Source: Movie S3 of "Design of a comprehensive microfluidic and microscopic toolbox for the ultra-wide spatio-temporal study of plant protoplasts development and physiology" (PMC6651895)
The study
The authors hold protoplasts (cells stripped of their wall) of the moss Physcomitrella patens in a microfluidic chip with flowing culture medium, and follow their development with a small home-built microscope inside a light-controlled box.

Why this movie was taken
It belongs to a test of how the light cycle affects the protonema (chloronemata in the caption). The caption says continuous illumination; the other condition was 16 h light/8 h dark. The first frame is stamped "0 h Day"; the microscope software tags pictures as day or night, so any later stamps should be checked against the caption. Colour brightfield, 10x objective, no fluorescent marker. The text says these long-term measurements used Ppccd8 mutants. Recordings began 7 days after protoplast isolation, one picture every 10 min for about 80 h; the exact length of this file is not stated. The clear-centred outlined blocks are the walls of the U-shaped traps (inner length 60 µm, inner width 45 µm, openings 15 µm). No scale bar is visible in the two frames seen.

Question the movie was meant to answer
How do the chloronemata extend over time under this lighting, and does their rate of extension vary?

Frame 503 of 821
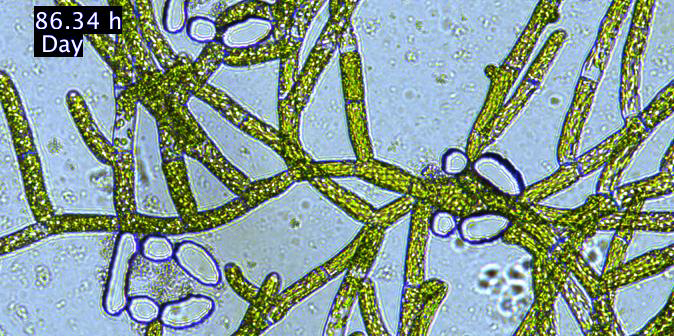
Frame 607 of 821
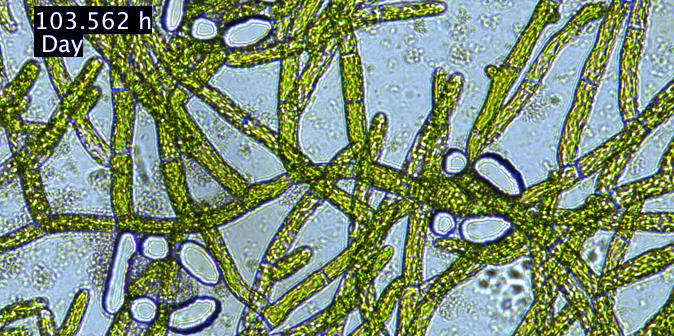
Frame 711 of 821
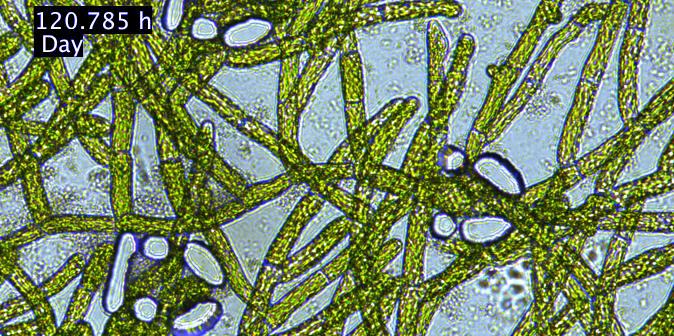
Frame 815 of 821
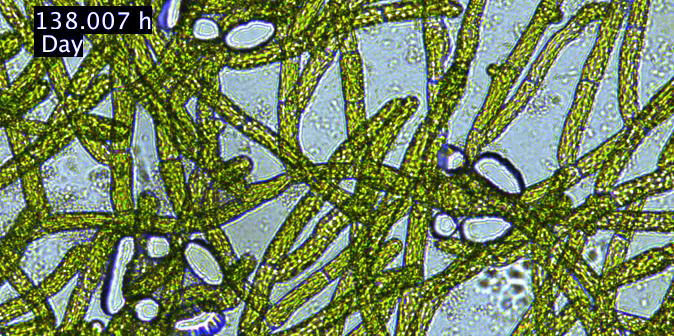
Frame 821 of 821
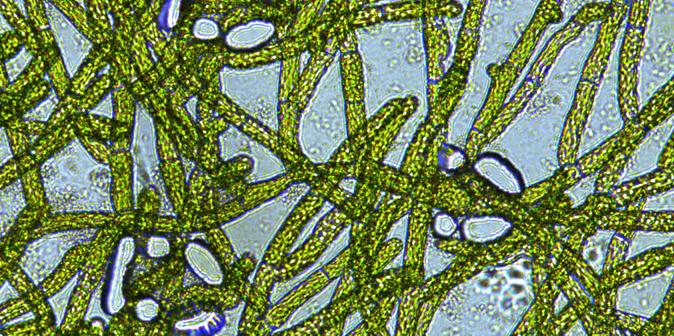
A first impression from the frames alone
Broad growth collapse under constant light, followed by patchy restart. Seen: tips that were still advancing at 103.6-107.9 h hardly move between about 109 and 117 h under unbroken 'Day' stamps. A minority then restart (the narrow apex above the main filament, one dark upright), while neighbours stay fixed beside open medium with chloroplasts retained. Inference: a shared limit (flow, nutrient, microbes, temperature, self-made inhibitor) slowed most tips, and apices differ in whether they can leave that state. Staggered cell cycles alone would not stop so many tips together. The background says recordings lasted about 80 h, while the stamps reach 138.7 h, so an 80 h analysis could miss this phase.

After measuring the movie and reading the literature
Moss in a microchip nearly stops growing late
After about 104 hours under constant light, 8 of 9 readable tips of one moss plant in a microchip slow sharply or stop within about five hours, and a few hours later what look like colonies of contaminating microbes also stop expanding, so a clogged, exhausted or spoiled chamber is more likely than a decision by the plant.

This moss plant grows through its chip for about 104 hours under constant light and then nearly stops. What is seen is firm; why is not tested, since flow, nutrients, gas and temperature were not recorded in the movie and there is no second chip.

Of 9 readable tips, 8 slow sharply or stop between about 106 and 111 h; one apex creeps on. New tissue falls from about 3,200 to 430 px per two hours, or to about 17% after allowing for the shrinking open background. Images neither drift nor repeat and the 'Day' tag persists. Four of the 8 tips restart, at about 112-117 h. Three stay fixed beside open medium and one creeps. Total growth stays near 20% of its former level, so the restart is a matter of a few tips. Times are by eye, because automatic trackers failed on several tips.

Small clusters in the open medium also enlarge in place, which looks like microbial contamination, though the organism is unidentified. Texture rises in 49 of 58 moss-free tiles, and 38 of those 49 reach 90% of their plateau at 105-115 h, including tiles with room left. Total coverage is then flat to 138 h. This suggests a limit on the whole chamber, but one result speaks against a single shared switch: moss growth has fallen by more than two thirds at 108.5 h while clusters still gain at full speed, ending some 5 h later. I therefore give about 55% to an overgrown chamber with obstructed flow and depletion, and about 25% to harm or competition from the microbes. Another paper reports overgrown moss partly blocking flow in a chip. A strigolactone density signal is unlikely in Ppccd8.

The source paper does not report this. Its text describes about 80 h and 'globally constant' growth, Fig. 6b plots one filament over a similar span, and the fluidics figure has no flow record. The supplement with temperature was unavailable. Fig. 5d appears to be this same plant, yet is called photoperiodic.

The idea that dividing apices escape is only a lead: all 4 restarting tips show a new wall near restart, but after movement begins, and two others divided without restarting. The result is mainly a caution about late frames in such recordings: one plant, one movie, no replicate.

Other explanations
Harm or competition from the microbes, about 25% (raised after). For: coverage gain roughly doubles at about 100-109 h, just before and during the moss decline, and moss stops first. Against: 4 tips restart with colonies still present; not tested with a clean chip.
Temperature or another box-wide change, about 8%. For: could stop both. Against: staggered restarts, colonies never resume; no log for this run.
Moss-made inhibitor, about 7%. For: dense plant. Against: long-term work used Ppccd8, which lacks strigolactone and does not show the wild type's stop. Other metabolites untested.
Lamp off, about 2%. Against: the 'Day' tag comes from light measured with the imaging lamp off and persists.
Space or contact, about 2%. Can end single tracks (D, I meet filaments); C, E and F stop facing open medium.
Independent cell cycles, about 1%; imaging artefact, below 1%.

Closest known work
Nearest: PMC6811556 (passages opened): moss in a PDMS microdevice; excessive protonema growth after 6 days partly blocks flow. Same: overgrown moss chamber. Differs: the effect given is poorer washout; no growth arrest or microbes in the passages read. Left as new: the time course of the arrest in one plant, the later plateau of the clusters, and the uneven restart.
PMC4049778 (passages opened): wild type stops after 3 weeks in light, Ppccd8 does not; strigolactone signalling. Differs: weeks on plates, and the mutant lacks that stop.
PMC9807217 (passages opened): colony growth and chloronema/caulonema growth under nitrogen starvation with and without autophagy; colony scale over days, no chip, no synchronous tip stop in the passages read.
PMC7018845 and PMC12944216 (title and opening only): bacterial signals on spore germination; chitin-induced calcium in protonema on a chip. Show that moss senses microbes, not that growth stops this way.

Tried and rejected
Stalled, repeated or drifting images. Crowding as the cause of the fall: normalising leaves 17%. Hidden nights: no plant-wide pauses before 104 h. A chamber jump at 101 h: no field displacement. Exact simultaneity of moss and cluster arrest: rejected, moss leads by roughly 5 h. Plateau merely from full coverage: not so, 35 tiles with room left plateau at the same time. Automatic restart times: not used. ROI c3 in a check: not used, moss entered it.

